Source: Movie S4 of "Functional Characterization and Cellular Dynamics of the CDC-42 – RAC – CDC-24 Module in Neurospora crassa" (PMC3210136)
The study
The authors examine two Rho-type GTPases, CDC-42 and RAC, and the exchange factor CDC-24 in the filamentous fungus Neurospora crassa. They use mutants, in vitro exchange assays and live confocal imaging to ask what each protein does in polarized hyphal growth.

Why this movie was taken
It is part of a set following each tagged protein while a hypha makes a lateral branch. The strain expresses CDC-42 tagged at its N-terminus with yellow fluorescent protein (YFP), from the Aspergillus nidulans gpdA promoter, in a strain deleted for the native cdc-42 gene. Yellow therefore reports where YFP-CDC-42 is. No drug treatment is mentioned. Living hyphae were imaged by the inverted agar block method on a laser scanning confocal microscope (100x oil objective). There is one fluorescence panel, 14 frames, with no printed clock; the frame interval is not stated. Scale bar 10 µm.

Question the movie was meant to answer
Where is YFP-CDC-42 in the hypha during lateral branch initiation, and does its distribution change over time?

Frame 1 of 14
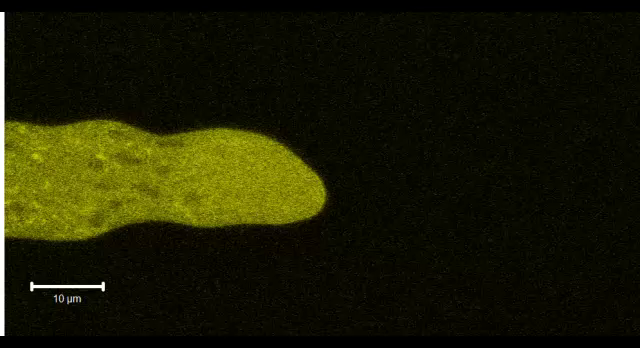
Neurospora hyphae grow by tip extension: secretory vesicles gather at the Spitzenkörper, a vesicle cluster behind the apex, and deliver membrane and wall-building enzymes to the tip surface. A lateral branch requires the hypha to set up a second such site on its flank, softening the existing wall there. In other fungi, CDC-42 helps choose and maintain these sites: an exchange factor such as CDC-24 loads it with GTP, and active CDC-42 on the plasma membrane recruits effectors acting on actin and exocytosis. The experiment asks where YFP-CDC-42 goes as a new site forms, and whether it arrives before or after the bulge.

At this moment the hypha holds most of its YFP-CDC-42 in the cytoplasm. The signal fills the terminal 15–20 µm evenly, with no clear crescent at the apical membrane and no bright patch on either flank, so no polarity site is evident and no branch has emerged. A GDP-bound pool kept off membranes by GDI would look like this, though strong cytosolic signal could hide a thin membrane fraction. Farther back, organelles, probably nuclei and vacuoles, exclude the protein, while scattered puncta may be endomembranes. The undulating flanks suggest earlier uneven growth; one frame cannot show whether the tip is extending.

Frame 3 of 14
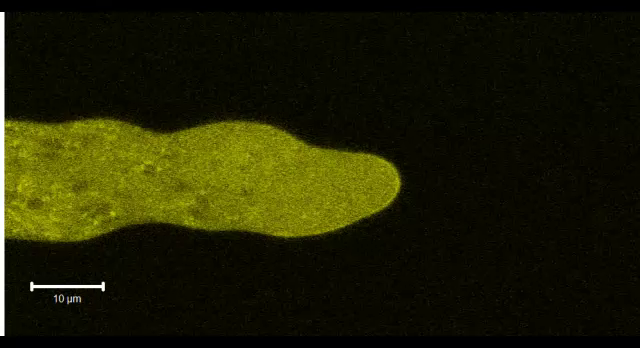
The hypha is extending at its apex, adding about 10 µm of new tip in two nearly equal steps of roughly 5 µm, so growth is steady at this sampling. Its growth axis also shifts: the apex swings toward the upper flank, leaving a notch below the old shoulder and a bulge on the opposite side. This supports the idea that the undulating flanks record uneven or wandering apical growth, probably from small displacements of the vesicle supply. The bulges near the tip are traces of that steering, with no branch yet.

YFP-CDC-42 still fills the apical cytoplasm, but a thin, slightly brighter rim now follows the apical dome and part of the adjoining flank. A membrane-bound, presumably GTP-loaded fraction would produce this, though the rim is faint and its onset uncertain. The organelles that exclude the protein have advanced behind the tip, probably carried by cytoplasmic flow and motors, leaving the apical zone largely free of them.

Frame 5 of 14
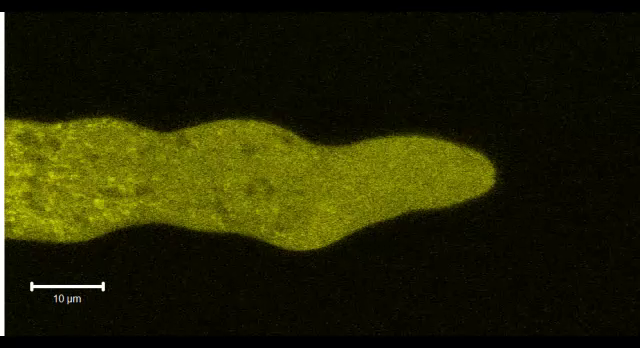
The hypha now appears to be growing in two places. Its apex extends by about 13 µm, slightly faster in the second step, and tapers as it swings back toward the axis. About 26 µm behind it, the lower flank pushes outward by nearly 2 µm, while the older shoulders hold still. Wall left behind by a tip normally stiffens, so continued swelling suggests local loosening and fresh wall delivery, probably an early branch site. I would therefore revise my last note: this bulge is more than a trace of steering, though delayed wall stiffening after the turn remains possible.

YFP-CDC-42 briefly looks brighter along the bulging membrane midway through the interval, then less distinct. That hints at recruitment during early swelling, but does not show that it came first. The apical rim also weakens, perhaps because the tapering tip left focus, while cytoplasmic signal remains strong. Protein-excluding organelles have moved up to the bulge region.

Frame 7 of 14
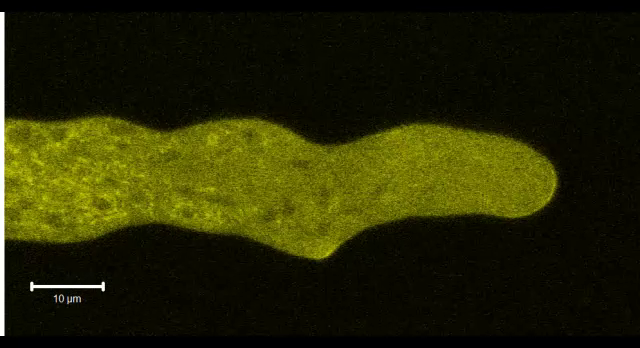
The hypha has now focused its flank swelling into a young lateral branch. The rounded bulge advances only about 1.3 µm outward, but it narrows to a blunt point tilted toward the main tip, and YFP-CDC-42 brightens into a crescent along its outer, forward-facing edge. Such local enrichment suggests CDC-42 recruitment and activation at one membrane patch, probably concentrating exocytosis and wall loosening there. This makes delayed wall stiffening an unlikely explanation for the swelling. The crescent is now about 30% brighter than the cytoplasm beneath it, roughly twice the excess of the brief patch seen during early swelling. That patch had lapsed and returned only faintly midway through this interval, so recruitment looks intermittent at first and firmer as the bulge sharpens. Whether the first patch came before the first swelling is still open.

The main apex keeps its own YFP-CDC-42 rim, so two polarity sites coexist. It advances about 5 µm, then 3.4 µm, while becoming blunter and turning toward the branch side, where the rim is now clearest. Competition for vesicles could slow it, but steering or broadening alone could also reduce forward extension. Most CDC-42 remains cytoplasmic.

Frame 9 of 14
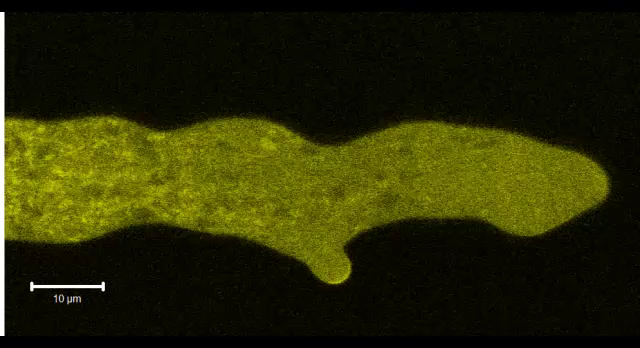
The flank site has become a true lateral branch, with YFP-CDC-42 still concentrated at its growing end. The branch extends about 1.9 µm in each of two steps, first hooking toward the main tip and then rounding into a dome about 5.5 µm wide, set off by a sharp notch on its forward side. A thin YFP-CDC-42 rim caps the dome while its sides show little, so the crescent travels with the new apex. That fits continual recruitment of CDC-42 to the membrane where exocytosis is presumably focused, beyond a role in marking the site. The cap is weaker midway, then about a third brighter than the cytoplasm beneath it, so it is at least as concentrated as in the pointed bud.

The main apex first broadens toward the branch side, advancing only 2.5 µm, then narrows, returns toward the hyphal axis and advances 4.6 µm, leaving a new shoulder. Steering and change of shape explain this swing in forward speed, because the main hypha's outline gains nearly the same area in both steps, about 52–54 µm². That is less than the 62 µm² of the preceding step, while the branch's gain rises from about 10 to 13 µm². Some sharing of vesicles between the tips therefore remains possible, but the outlines do not report vesicle traffic. The main apex's YFP-CDC-42 rim fades after the turn, through either weaker membrane binding or a focus shift.

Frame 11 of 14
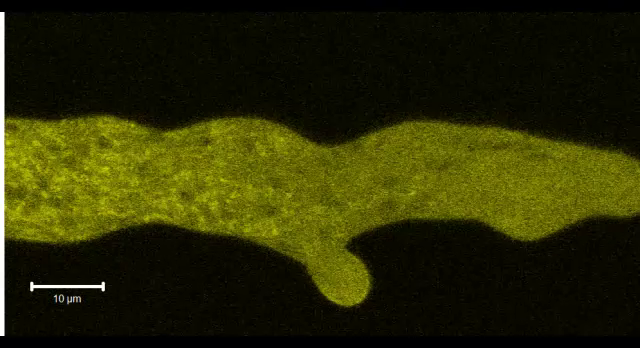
The branch now extends as a second growing tip alongside the main one. It adds about 2 µm and then 1.4 µm, still angled forward, while its dome widens to about 7 µm and begins to overhang a neck that stays near 6 µm. The main apex advances nearly 4 µm while tapering and then leaves the field. In that first step the branch accounts for about a quarter of the new area added to the hypha's outline, up from a fifth just before, while the combined gain falls only slightly. The two tips could be dividing a roughly fixed supply of membrane and wall material, but shape alone cannot show that.

YFP-CDC-42 first stays strong at the branch's outermost, forward-facing end, about a quarter brighter than the cytoplasm beneath. By the end it is fainter and spread over a longer arc of the dome. Active CDC-42 may be spreading over a larger growing surface, or less may be bound; continued growth argues against loss of polarity. The branch interior is evenly filled, without obvious protein-excluding organelles, much like the main apex. Farther back, mottled cytoplasm moves forward to the branch base, and elongated dark organelles enter the region behind the main tip, probably carried by bulk flow or motors.

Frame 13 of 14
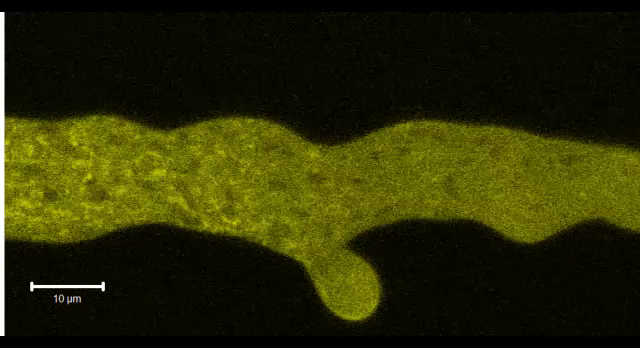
The branch remains polarized but its extension slows: it grows roughly 1.5 µm and then only about 0.6 µm, while the dome broadens from a little over 7 to about 8.5 µm. New wall is probably being spread over a wider surface rather than focused at a point, as in the main tip's broadening episodes, although one short step cannot establish a lasting slowdown. The YFP-CDC-42 rim nearly disappears midway, no brighter than non-growing flanks, and then returns along a broad arc centred on the outermost end, nearly 20% above the cytoplasm. It was faintest during the longer step and clearer during the shorter one, so the visible rim does not simply track extension rate. Its return supports a spread-out, fluctuating CDC-42 domain over loss of the polarity site.

The main hypha also widens at the field edge, from about 7.5 to 11 µm, leaving a new notch and shoulder on the branch side. Its growing flank is probably still expanding just behind the unseen apex.

Protein-excluding organelles now reach the branch base and beyond, but none is distinct inside the branch. Behind them, brighter patches and strands stand out between dark bodies, possibly CDC-42 on endomembranes or cytoplasm squeezed between organelles.

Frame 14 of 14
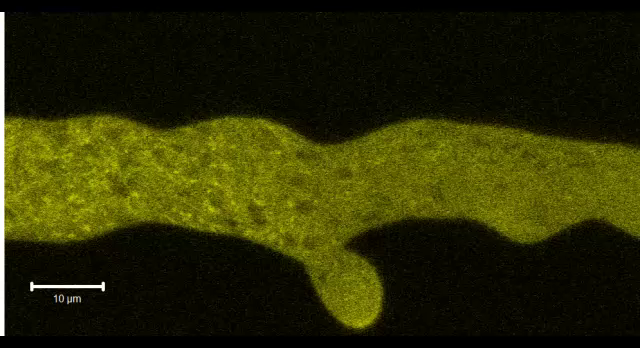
The branch picks up again, extending about 1.2 µm, roughly double the last step, while its maximum width stays near 8.5 µm. Most of the gain is directed outward, away from the main hypha, so the branch has probably steered its vesicle supply back toward the outermost point. The slowdown I noted was therefore brief. YFP-CDC-42 strengthens at that end to about a quarter above the cytoplasm beneath, close to its level earlier in outgrowth though over a longer arc, so the polarity site has persisted and the cap has partly refocused.

More protein-excluding organelles, probably nuclei or vacuoles, crowd the branch base, and one faint dark body may have entered its neck, suggesting that older cytoplasm is starting to supply the branch. The main hypha still widens by over 1 µm at the field edge, while its older shoulders hold still.

Overall, YFP-CDC-42 is mainly cytoplasmic, with a small membrane fraction that appears briefly on the swelling flank, forms a clear crescent as the bulge sharpens, stays strong in early outgrowth, nearly fades as the dome broadens and then recovers. Whether recruitment preceded the first swelling remains unresolved.

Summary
Neurospora hyphae grow by delivering vesicles to a small area of tip membrane, and branching requires a second such area on the flank. Active CDC-42 is thought to help define these sites. The frame interval is unknown, so times are frame numbers.

In frame 1, the hypha held YFP-CDC-42 mostly in its cytoplasm. The apex extended about 23 µm by frame 5 while wandering from side to side, leaving shoulders and notches. One bulge, formed around frame 3 as the tip turned, kept swelling well behind the apex through frame 5. By frame 7 it had sharpened and carried a clear YFP-CDC-42 crescent. By frame 9 it was a short dome-shaped branch capped by a strong thin rim. It kept extending to frame 14, with a brief slowdown near frame 13, and its dome widened to about 8.5 µm over a neck that stayed near 6 µm. The main apex continued growing until it left the field by frame 11. Protein-excluding organelles crowded the branch base late, with perhaps one entering the neck.

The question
This movie answers partly. YFP-CDC-42 is mainly cytoplasmic throughout, with a small membrane-associated fraction at growing surfaces. Its distribution changes: no flank patch is visible in frame 1, a weak patch marks the swelling flank in frame 4 and is gone in frame 5, and a crescent is clear by frame 7. The rim dips in frame 8, is strong in frames 9 and 10 (about 25–35% above the cytoplasm beneath), almost vanishes in frame 12 and recovers over a broader arc by frame 14. The main apex shows its own intermittent rim, clearest around frames 3 and 6 to 8. CDC-42 therefore accompanies branch emergence and stays with the new tip. Whether it arrives before swelling is unresolved, because bright cytoplasm and focus could hide a weak patch. Localization alone cannot show activation or necessity.

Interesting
The branch arose from a bulge left by a turning tip. Leftover polarity proteins or soft wall there may favor branching. Confidence is low: a similar later shoulder had not branched by frame 14, and in the companion YFP-CDC-42 tip movie a turning hypha left a shoulder that did not branch. In the companion YFP-RAC movie, however, a branch also formed on the outer side of a turn, and RAC formed a flank crescent before an obvious bulge. Map many branches against earlier turns, imaging CDC-42 and RAC together, with FM4-64 marking the Spitzenkörper.

The branch and main tip may share a limited supply. From frames 7 to 10 the outline's total area gain stayed near 60–66 µm² per frame, while the branch's share rose from about 15 to 27%. In Neurospora, the main tip has been seen to pause briefly when a branch starts (PMC3265482). Confidence is low, since outlines are not vesicle counts and the main tip was already slowing from a fast step. Track labelled secretory vesicles at both tips.

The young branch filled with cytoplasm largely free of visible excluding organelles, which gathered at its base later. The neck, cytoskeleton or flow might delay their entry. I am moderately confident of the delay, but not of their identity. Label nuclei and vacuoles, track their entry, and disrupt microtubules.

